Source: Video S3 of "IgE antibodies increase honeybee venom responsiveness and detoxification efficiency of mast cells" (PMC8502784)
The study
The authors test how IgE antibodies affect the response of cultured mouse and human mast cells to honeybee venom, and what products released by mast cells do to the venom.

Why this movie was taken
It follows single live mast cells cultured from mouse fetal skin. They were incubated overnight with serum from mock-immunized mice (pre-treated with isotype control antibody) or from venom-immunized mice (pre-treated with isotype control or anti-IgE antibody), then exposed to 10 µg/ml venom. The frames do not print the serum; if this is Video S3, it is venom-immune serum pre-treated with anti-IgE. Single-panel confocal fluorescence merge: Fluo-4 (green, calcium), avidin-sulforhodamine (AvidinSR, red, binds granule material exposed when a mast cell degranulates), To-Pro-3 (turquoise, viability dye marking dead cells). The printed clock runs from 0 to 61 min. Scale bar 20 µm.

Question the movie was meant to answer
Under this serum condition, do the calcium, avidin and viability signals of individual cells change after venom, and if so when and in which cells?

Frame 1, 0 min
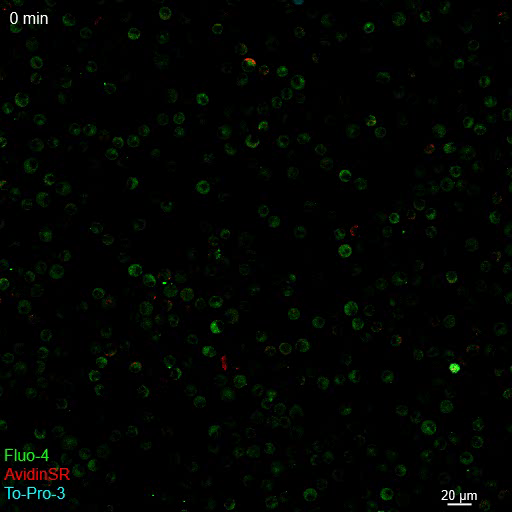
These mouse skin-derived mast cells are packed with granules holding proteases and amines bound to heparin. IgE from serum normally sits on their FcεRI receptors. In mast cells generally, when venom antigen cross-links that IgE, signalling through Syk and PLCγ releases stored calcium and opens plasma-membrane calcium entry, and granules fuse with the surface. Avidin can then bind the exposed heparin. Venom also has IgE-independent routes: its peptides can trigger mast cells directly, while melittin and phospholipase A2 can damage membranes, letting in calcium and eventually To-Pro-3. The experiment asks which of these outcomes each cell reaches; if the serum was anti-IgE-treated, the IgE route should be weakened, though venom-specific IgG may remain.

At 0 min the population is mostly resting and alive. Most of the rounded cells hold low, uneven Fluo-4 signal, often as a rim around a darker interior, probably the nucleus or dye-excluding granules. One cell is much brighter, so its calcium may already be high. A few cells carry AvidinSR patches or crescents at their edges, suggesting granule material was exposed before or during handling. To-Pro-3 is almost absent, apart from a faint spot at the field's margin, so nearly all membranes are intact. This is the baseline for judging the venom response.

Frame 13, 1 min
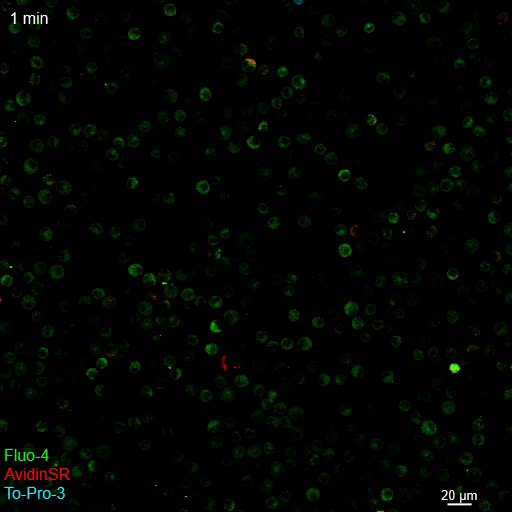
The mast cells stay at baseline through the first minute: no cell makes a clear, lasting Fluo-4 jump, no new AvidinSR-coated cells appear, and To-Pro-3 remains confined to the faint spot at the margin. Small differences in cell brightness come and go as the rounded, loosely settled cells shift and turn through the thin confocal section, so they need not reflect calcium signalling.

The one very bright cell stays bright throughout, which argues against a brief calcium spike. It probably has sustained high calcium or simply holds more dye, and without To-Pro-3 staining it shows no sign of a ruptured membrane. The AvidinSR-marked cells keep their patches without spreading, consistent with granule material exposed earlier rather than ongoing exocytosis.

The frames do not show when venom arrives, so this quiet minute could precede exposure. It cannot yet be credited to loss of IgE.

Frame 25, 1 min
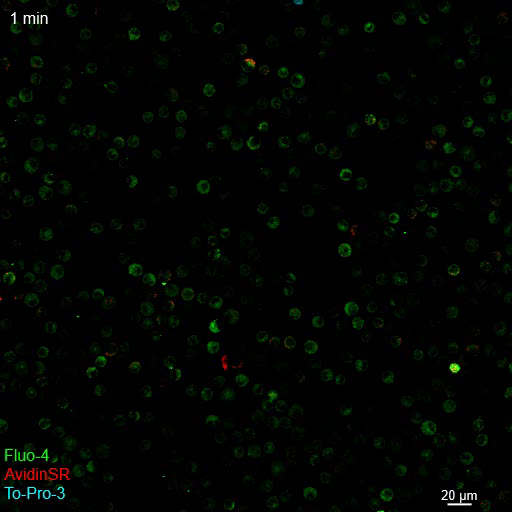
The mast cell population remains essentially at rest, with no shared calcium rise, no wave of granule exposure and no To-Pro-3 uptake by a further cell. The dead or dying cell at the field's margin is taking up more To-Pro-3, as expected when dye keeps reaching nucleic acid through a failed membrane. One possible calcium responder lies in a loose cluster below the AvidinSR-rich crescent: its Fluo-4 signal brightens by about half and stays up through the last part of the interval. That could be an isolated calcium rise, but the cell also blurs and shifts, so drifting into the confocal section could explain it. It gains no obvious AvidinSR coat.

The persistently bright cell shows more AvidinSR overlap than at the start while its Fluo-4 stays nearly level. More exposed granule matrix may be reaching the section, or binding avidin, on a cell already high in calcium or dye.

A few other cells show slightly clearer AvidinSR specks or rims. Most were already marked, and their patches change shape as the cells turn, so this probably reflects old exposed matrix coming into view. Neighbours stay dim, so nothing yet suggests a common stimulus acting on the whole field or broad membrane damage by melittin.

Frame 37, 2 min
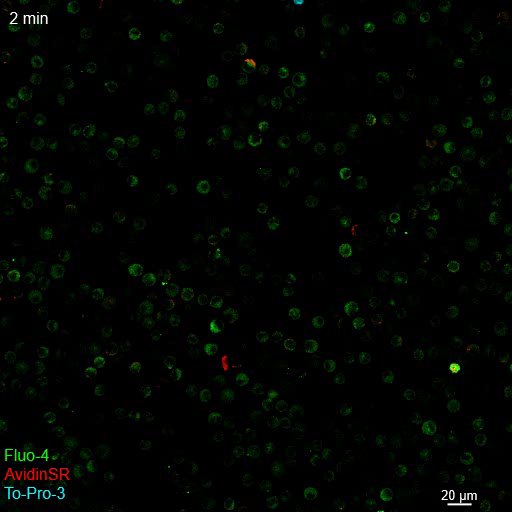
The mast cells in the field remain at rest through the second minute, but the cell at the field's margin is now clearly dead: its To-Pro-3 signal has become intense and compact, about three times its starting level. It was already faintly stained at 0 min, so its membrane had probably failed before recording began and the dye is still reaching nucleic acid. No other cell takes up To-Pro-3.

Fluo-4 shows no coordinated calcium rise, and AvidinSR reveals no newly coated cell. The possible calcium responder in the loose cluster below the AvidinSR-rich crescent dims somewhat by the end of the interval, and it never gains an avidin coat. Either a small transient is subsiding or the blurred cell is drifting back out of the section.

The persistently bright cell holds its signal, and the AvidinSR crescent keeps its form, as expected for heparin-rich matrix exposed earlier.

In sensitised mast cells generally, antigen raises calcium within seconds to a few minutes. The quiet here could mean weak IgE signalling, but venom may simply not have reached these cells yet, so the two cannot be separated.

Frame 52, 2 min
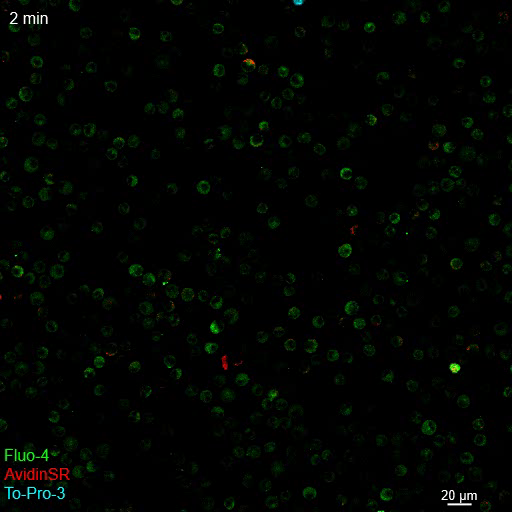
The mast cells stay at rest: Fluo-4 shows no shared calcium rise, and To-Pro-3 marks no cell beyond the dead one at the margin, whose nuclear staining keeps strengthening. Membranes elsewhere remain intact. The possible responder in the loose cluster brightens slightly again, with a few AvidinSR specks but no coat. A faint AvidinSR arc on a cell near the persistently bright one looks fuller at some moments and thinner at others. That fits an already exposed patch of granule matrix turning through the section better than fresh exocytosis, which should add avidin-binding sites that stay.

The persistently bright cell's strong Fluo-4 overlaps AvidinSR-positive spots, so it may have already degranulated and kept its calcium high, rather than simply holding more dye. Bleed-through from intense Fluo-4 could mimic some overlap, but AvidinSR eases here while Fluo-4 barely changes, so bleed-through is unlikely to be the whole signal. Its neighbours remain dim, so whatever activated or stressed it is not visibly spreading to them.

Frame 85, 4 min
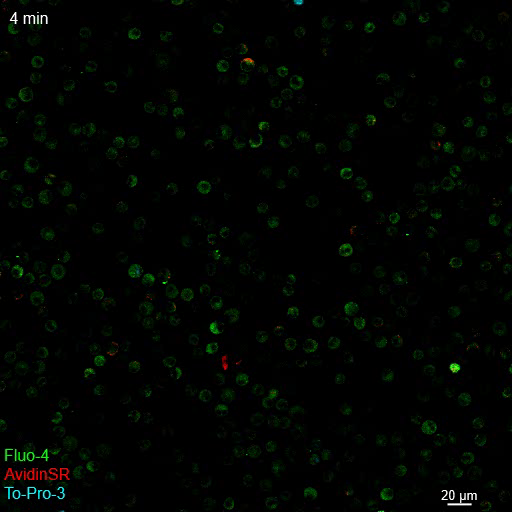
Two mast cells in view begin to leak To-Pro-3 near the end of this interval, the first sign of new membrane failure. From about 3.7 min a faint signal builds inside each, one in a separate loose cluster and one well below the AvidinSR-rich crescent. Neither shows a Fluo-4 surge or AvidinSR coat beforehand, so their membranes fail without a visible calcium response or degranulation. The other cells exclude the dye, apart from the dead cell at the margin.

The possible responder below the crescent stays raised until nearly 4 min and then starts to fade, with part of its signal concentrated in a compact spot at its edge. A dye-rich fragment or compartment moving through the section is probably the better explanation, though a small calcium rise remains possible. The persistently bright cell's AvidinSR overlap returns to its starting level while its Fluo-4 falls only slightly.

Small AvidinSR patches on a few other cells appear and thin without spreading, so they do not show progressive granule exocytosis. With the time of venom addition unmarked, the rest of the field's quiet cannot yet distinguish blocked IgE signalling from a pre-exposure baseline.

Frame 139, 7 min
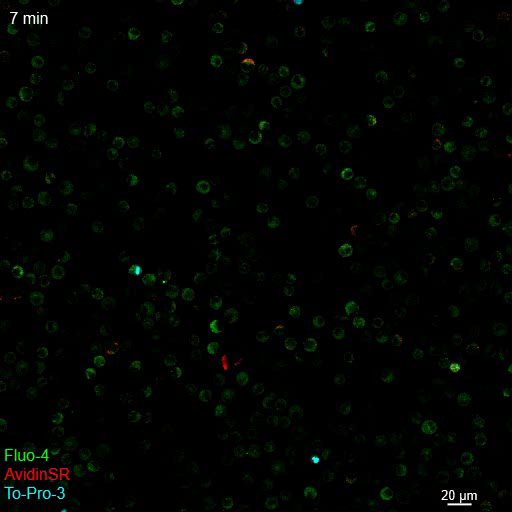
The two leaking mast cells now lose membrane integrity outright. To-Pro-3 jumps to its full brightness in both between about 4.3 and 4.6 min, within some 10 s of each other although the cells lie about 230 µm apart, and it persists. One is at the edge of a loose cluster, separate from the one holding the possible responder; the other is well below the AvidinSR-rich crescent. To-Pro-3 brightens on binding nucleic acid, which would explain the compact, probably nuclear signal. The near-simultaneous failure hints at a shared trigger such as venom, but two cells among hundreds could coincide by chance.

Neither death follows a Fluo-4 surge or AvidinSR coat. AvidinSR then appears at the edge of the lower cell within about a minute. The order suggests that membrane rupture exposed granule matrix, rather than exocytosis preceding death. Melittin or phospholipase A2 could do this, but the movie does not show the cause.

The persistently bright cell starts to lose Fluo-4 at about 5 min and is down nearly a third by 7 min without clear To-Pro-3 uptake. Its neighbours fade far less, so falling calcium or dye loss is likelier than bleaching. Most other cells remain at baseline.

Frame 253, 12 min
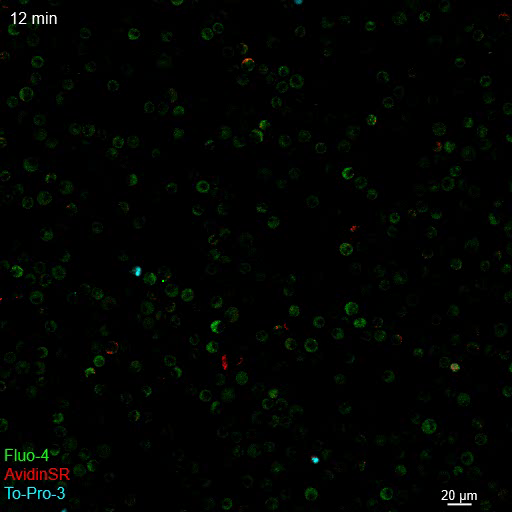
The mast cells that lost membrane integrity remain the only clear casualties: both stay strongly To-Pro-3-positive through 12 min, and no other cell in view joins them. Both are now gaining AvidinSR beside the stained nucleus, plainly in the lower cell and faintly in the cluster cell. Avidin is probably reaching heparin-rich granules through or around the ruptured membrane, so this signal need not mean regulated degranulation. The cluster cell loses most of its remaining Fluo-4 while its To-Pro-3 persists, as expected if the calcium dye leaks out while To-Pro-3 stays bound to nucleic acid. The absence of further deaths argues against rapid, field-wide lysis by melittin.

The formerly brightest cell has lost half its Fluo-4 by about 9 min and now looks pale and mixed, with AvidinSR more apparent. The field dims only slightly over the same period, so calcium or dye content is falling in this cell specifically, which unmasks granule matrix already exposed; faint To-Pro-3 entry cannot be excluded.

Other AvidinSR patches change shape or gain a small neighbouring fleck, but most mark cells that were already positive, so turning or slight matrix spreading is likelier than new exocytosis. Fluo-4 elsewhere shows no shared calcium rise.

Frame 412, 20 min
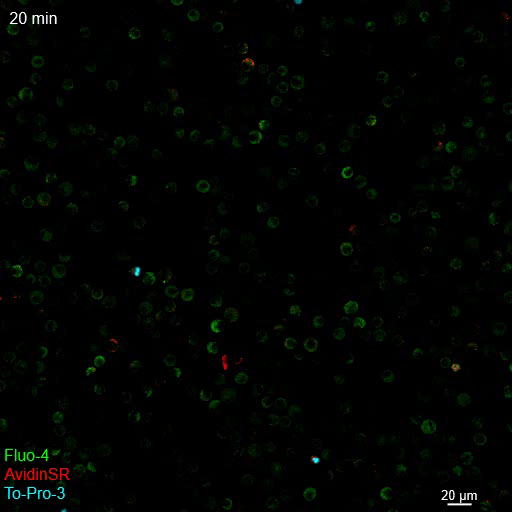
The living mast cells stay quiet from 12 to 20 min. Fluo-4 shows no shared or sustained calcium rise, and they keep the dye inside while excluding To-Pro-3, so their membranes still hold. The two cells that died earlier remain strongly To-Pro-3-positive and keep slowly gaining AvidinSR, as granule matrix in a ruptured cell would. Their close neighbours stay unstained, so death is not spreading from them.

AvidinSR gains no lasting hold on any living cell that lacked it. One marked cell alternates between a nearly complete rim and a partial arc, as expected if a coated cell turns through the section, while the most compact avidin-rich mass persists, probably because heparin-bound granule matrix disperses slowly. The formerly brightest cell stays pale and AvidinSR-positive, with no sign of calcium recovery.

A companion movie, by file order probably immune serum without anti-IgE, shows what a response looks like: from about 8 min, resting cells build AvidinSR rings in place, several of them by 13 min, without an obvious Fluo-4 surge. Here no such ring forms by 20 min. That fits weakened IgE signalling, although neither movie prints its serum or venom time.

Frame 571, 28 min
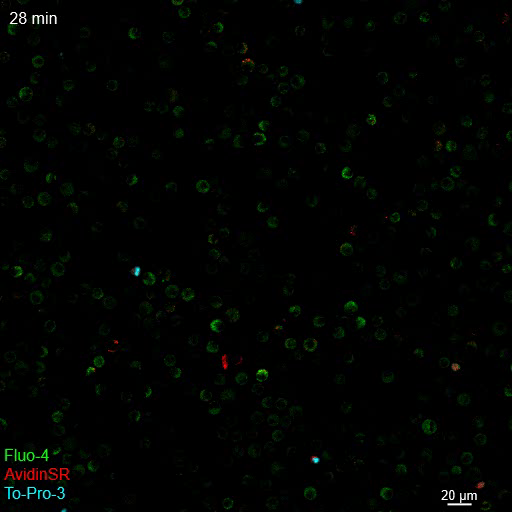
Most mast cells remain at rest from 20 to 28 min, but one Fluo-4-positive cell appears beside the compact avidin-rich mass by 21 min and stays. It enters as a small sliver and widens to a full outline over about 30 s, as a floating cell would when it settles through the section. Its Fluo-4 matches the brightest resting cells rather than exceeding them, and it has the same dark interior, so it need not be activated; high calcium or a heavy dye load would look alike. Its upper rim looks AvidinSR-positive, though spectral overlap may contribute. Its neighbours stay dim and it excludes To-Pro-3, so its membrane is intact.

A second avidin-marked body appears near the lower margin by 22 min and persists. No resting cell was visible there, so it too probably settled from above and is weak evidence for fresh degranulation.

No further cells die. AvidinSR persists against the stained nucleus of the lower dead cell, consistent with granule matrix left exposed after its membrane failed.

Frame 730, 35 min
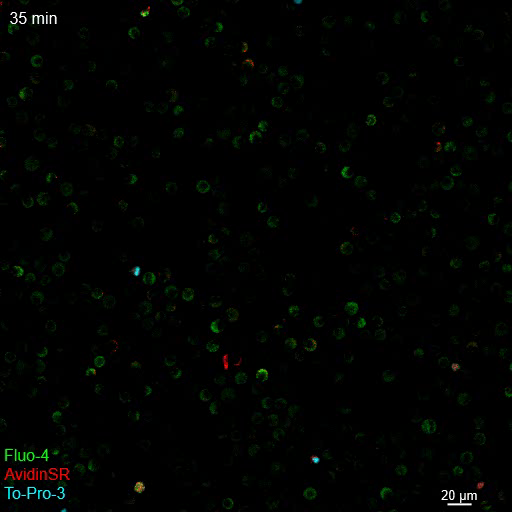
The mast cell population stays quiet from 28 to 35 min, but two more cells carrying both Fluo-4 and AvidinSR signal appear. One, near the lower margin, is present by 29 min and stays. The other, at the upper margin, appears at about 34 min. Neither site held a visible resting cell at 28 min, and both bodies slide several micrometres as they come into focus, so they arrive already carrying both signals. Degranulation out of view, followed by drift or settling into the section, is therefore likelier than a response here.

These sporadic, separate appearances do not resemble a shared IgE-driven wave, and neighbouring cells stay dim. One already marked cell on the far side of the field gains a more compact AvidinSR patch. Its marked area fluctuates rather than growing steadily, so turning is likelier than new exocytosis; the absence of a Fluo-4 surge would not by itself rule exocytosis out.

To-Pro-3 marks no additional clear death, so most membranes still hold. The bright cell beside the avidin-rich mass keeps its Fluo-4 signal, consistent with sustained calcium or a heavy dye load.

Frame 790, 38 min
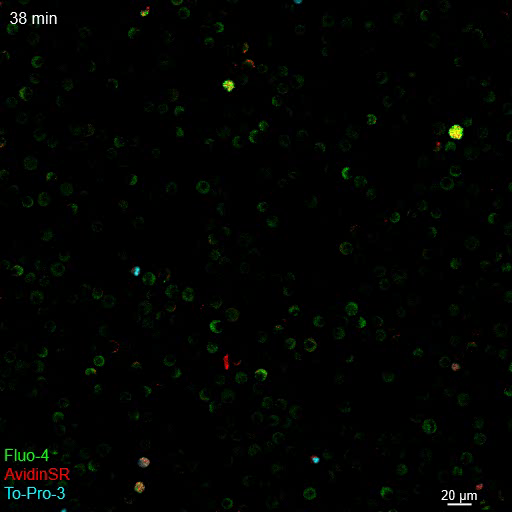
Three strongly marked mast cells join the otherwise quiet population, and at least two plainly move in. At about 36 min, within some 10 s of each other, a cell carrying AvidinSR, Fluo-4 and probably some To-Pro-3 appears at the lower margin and an intensely Fluo-4- and AvidinSR-positive cell appears in the upper field. The first glides past the avidin-marked cell that settled there earlier, slowing by 38 min; the second drifts about 10 µm in the same general direction. Their shared timing and motion suggest a fluid movement carrying loose cells, and directly support the earlier reading that already degranulated cells drift into the section. The first cell's mixed signal suggests a partly leaky membrane.

The third arrives at 38 min beside an AvidinSR patch, where no resting cell was visible, and grows to full width within about 10 s, as a cell settling through the section would. High calcium with exposed granule matrix fits degranulation with the membrane still intact in both intensely marked cells, since To-Pro-3 is absent, though spectral overlap may add to the avidin signal. They were probably activated elsewhere; a very fast response just out of focus is possible.

Their neighbours stay dim, so whatever activated these cells does not produce a shared response.

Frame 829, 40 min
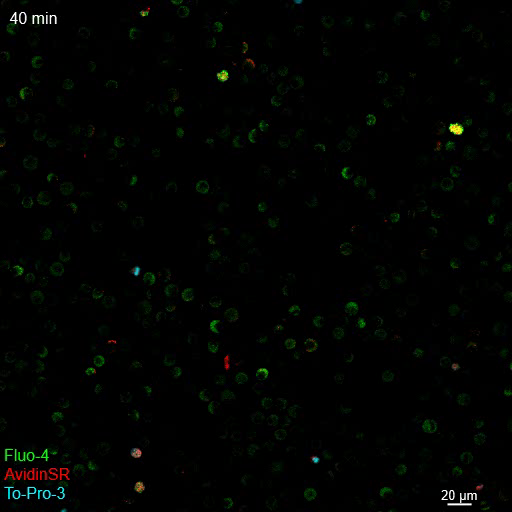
The degranulated-looking cells are being carried across a still-resting population. The bright cell in the upper field and the mixed-signal cell near the lower margin both creep in nearly the same direction, about half a scale bar in two minutes, while most resting neighbours hold their places. Shared motion in such widely separated cells fits slow fluid drift of poorly attached cells better than migration, and supports the view that these cells were activated elsewhere.

Both intensely Fluo-4-positive cells stay bright without To-Pro-3 uptake, consistent with sustained calcium behind an intact membrane. The upper one looks more lobed and the other flatter; rolling through the section could explain both, though surface blebbing or bulging granule matrix remains possible.

A marked cell left of the avidin-rich mass again condenses from a faint rim into a bright AvidinSR arc. It has alternated between these forms before without a net gain, so turning is likelier than exocytosis. No further cell dies or shows a clear calcium rise.

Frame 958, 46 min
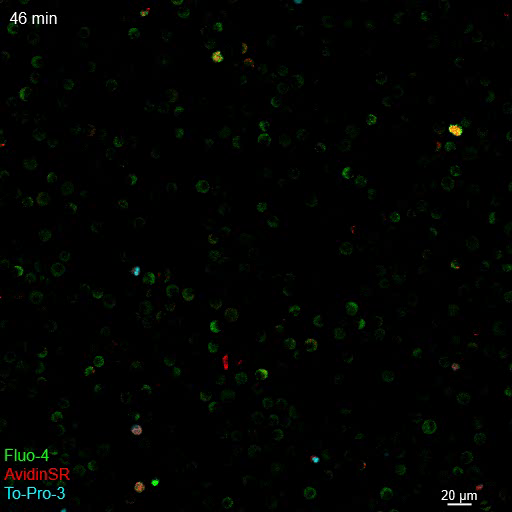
One mast cell that has been resting in view for most of the movie now exposes granule matrix. Well below the intensely marked cell that arrived at 38 min, it first shows small AvidinSR spots at its edge at about 41 min, and by 46 min these have grown into bright patches. Its Fluo-4 becomes somewhat brighter and more compact only after the spots appear, and it excludes To-Pro-3. Because the cell stays in place, limited exocytosis with an intact membrane is the likeliest reading, although a hidden patch turning into the section remains possible. It is alone, so this is not a shared IgE-driven wave.

The degranulated-looking cells that drifted in are losing Fluo-4 while keeping AvidinSR, most clearly the one that arrived at 38 min. Calcium is probably being pumped out, or Fluo-4 is leaking or bleaching, while heparin-rich matrix keeps holding avidin. Neither of the two brightest takes up To-Pro-3, so gross rupture is unlikely. The mixed-signal and upper-field cells slow after moving about one scale bar, as drifting cells would when settling.

A compact, intensely Fluo-4-positive cell enters at the lower margin by 45 min and moves inward, with no clear AvidinSR or To-Pro-3. Its calcium is probably high without granule exposure; heavy dye loading is another possibility. No new deaths occur.

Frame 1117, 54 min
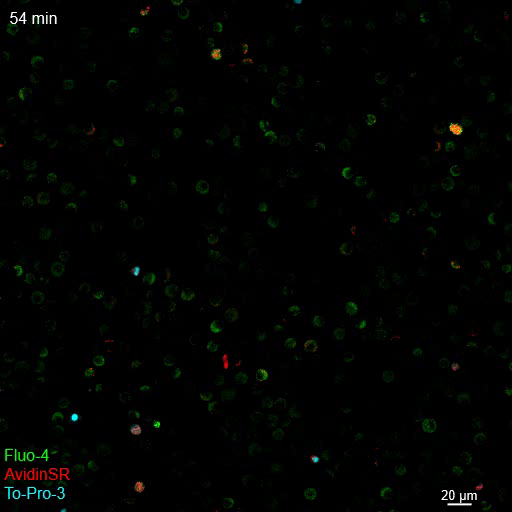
The mast cells still show no shared response, but a newly visible dead cell joins the field. A compact, intensely To-Pro-3-positive body comes into focus in the lower field at 49 min, preceded at that spot by only a faint To-Pro-3 haze and no visible resting cell, then barely shifts. A cell already dead and settling into the section fits this best; rupture just out of focus is less likely. It has no clear Fluo-4 or AvidinSR, so it gives no evidence of calcium signalling or degranulation before death.

The in-view cell that exposed granule matrix keeps its AvidinSR patches, and they brighten further toward 54 min while To-Pro-3 stays out. Persistence in a stationary cell strengthens limited degranulation over a passing turn.

The compact Fluo-4-bright body is carried more than two scale bars inward, fast until about 50 min and then slowly, as passive drift and settling would produce. It becomes smaller and patchier while excluding To-Pro-3. It could be a shrunken, calcium-loaded cell or a cell fragment.

Both degranulated-looking upper cells shift further from Fluo-4 toward AvidinSR: calcium or dye falls while exposed matrix persists. Small avidin arcs elsewhere sharpen and fade again, so turning cells remain likelier than new exocytosis there.

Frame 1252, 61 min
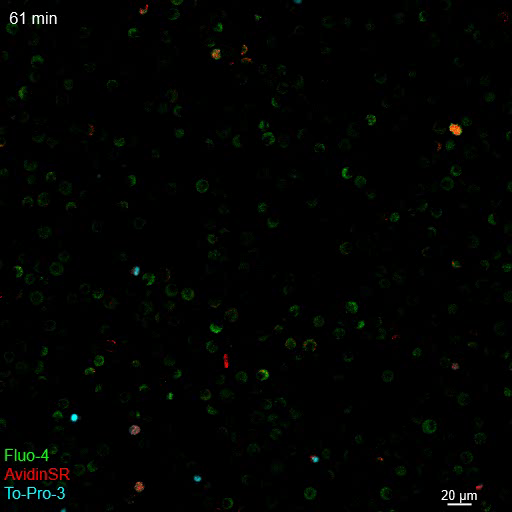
The mast cells finish the hour without a shared calcium, degranulation or death response. Most still hold low Fluo-4 and exclude To-Pro-3. A small To-Pro-3-positive body appears near the lower margin only in the last seconds, where no resting cell was visible; an already dead cell probably drifted in, although rupture just out of focus remains possible. The in-view cell that exposed granule matrix keeps its AvidinSR patches without To-Pro-3.

The compact Fluo-4-bright body travels about one more scale bar, mostly by 57 min, then nearly stops and dims. It gains neither an AvidinSR coat nor To-Pro-3, so calcium decline, dye loss or a turn out of the section could explain the fading. The upper-field degranulated-looking cell becomes still more AvidinSR-dominated.

Two companion movies give a contrast, with serum inferred only from file order. With untreated immune serum, several in-view cells build AvidinSR rings between about 8 and 13 min; here one does so, partially and late. With mock serum, To-Pro-3-positive bodies rise from about four to about thirty between 35 and 46 min; here only a handful are seen. Weak IgE signalling after anti-IgE treatment would explain the missing rings. The low death rate needs another reason, perhaps venom-specific IgG or a difference between single fields.

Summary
Mast cells store proteases and amines bound to heparin in granules. In mast cells generally, venom antigen cross-links IgE on FcεRI, calcium rises, and granules fuse with the surface, exposing heparin to avidin (PMC5996070). Venom can also activate or damage cells without IgE.

Here most cells stayed at rest for 61 min, with low Fluo-4 and no To-Pro-3. A few already carried AvidinSR, one had high Fluo-4, and a cell at the margin was already taking up To-Pro-3 at 0 min. Two cells in view began to leak To-Pro-3 at about 3.7 min and became strongly positive between 4.3 and 4.6 min, nearly together, without a calcium surge; AvidinSR built up at both afterwards. The initially bright cell lost Fluo-4 from about 5 min. From 22 min, and mainly between 34 and 38 min, AvidinSR-marked cells, most also rich in Fluo-4, appeared where no resting cell had been seen; several visibly drifted or settled in, so they were probably activated elsewhere. The two in the upper field then lost Fluo-4 but kept AvidinSR. From about 41 min one cell resting in view gained lasting AvidinSR patches. Further To-Pro-3-positive bodies appeared at 49 and 61 min, probably already dead.

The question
The movie largely answers: signals change in only a few cells, with no shared response. Among cells already in view, two take up To-Pro-3 by 4.6 min (resting at 0 and 2 min, strongly positive at 7 and 20 min), and one gains AvidinSR from about 41 min (clear at 46 and 54 min), with a modest later rise in Fluo-4. No resting cell in view shows a large, lasting calcium rise. The bright Fluo-4- and AvidinSR-positive cells at 38 min arrive already marked, so their onset was not recorded. In a companion movie, by file order probably immune serum without anti-IgE, several in-view cells build AvidinSR rings between about 8 and 13 min. The near absence of that here fits loss of the IgE route. Serum identity and venom timing are not printed and each condition is one field, so IgE dependence is supported rather than proven.

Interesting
1. The two in-view cells rupture within about 10 s of each other, some 230 µm apart, and gain AvidinSR only afterwards. Membrane failure may let avidin reach granule matrix without exocytosis, so avidin alone cannot mark degranulation in dead cells. The order is clear; a shared venom trigger is a guess from two cells. Test with a marked venom addition, no-venom controls, and purified melittin or phospholipase A2.

2. One resting cell gains AvidinSR patches from about 41 min without To-Pro-3, and Fluo-4 rises little. Companion-movie cells also build AvidinSR rings without an obvious Fluo-4 surge. Calcium rises may be brief or local, or Fluo-4 may be too dim to show them. The AvidinSR gain is clear; that it is exocytosis is fairly likely. Test with faster imaging, a ratiometric calcium dye and three-dimensional stacks.

3. Few cells die here, while To-Pro-3-positive bodies rise to about thirty in a companion movie that is probably mock serum. Venom-specific IgG left after IgE removal might neutralise the venom. The difference between fields is clear; its cause is a guess. Test with IgG-depleted serum and repeated fields.

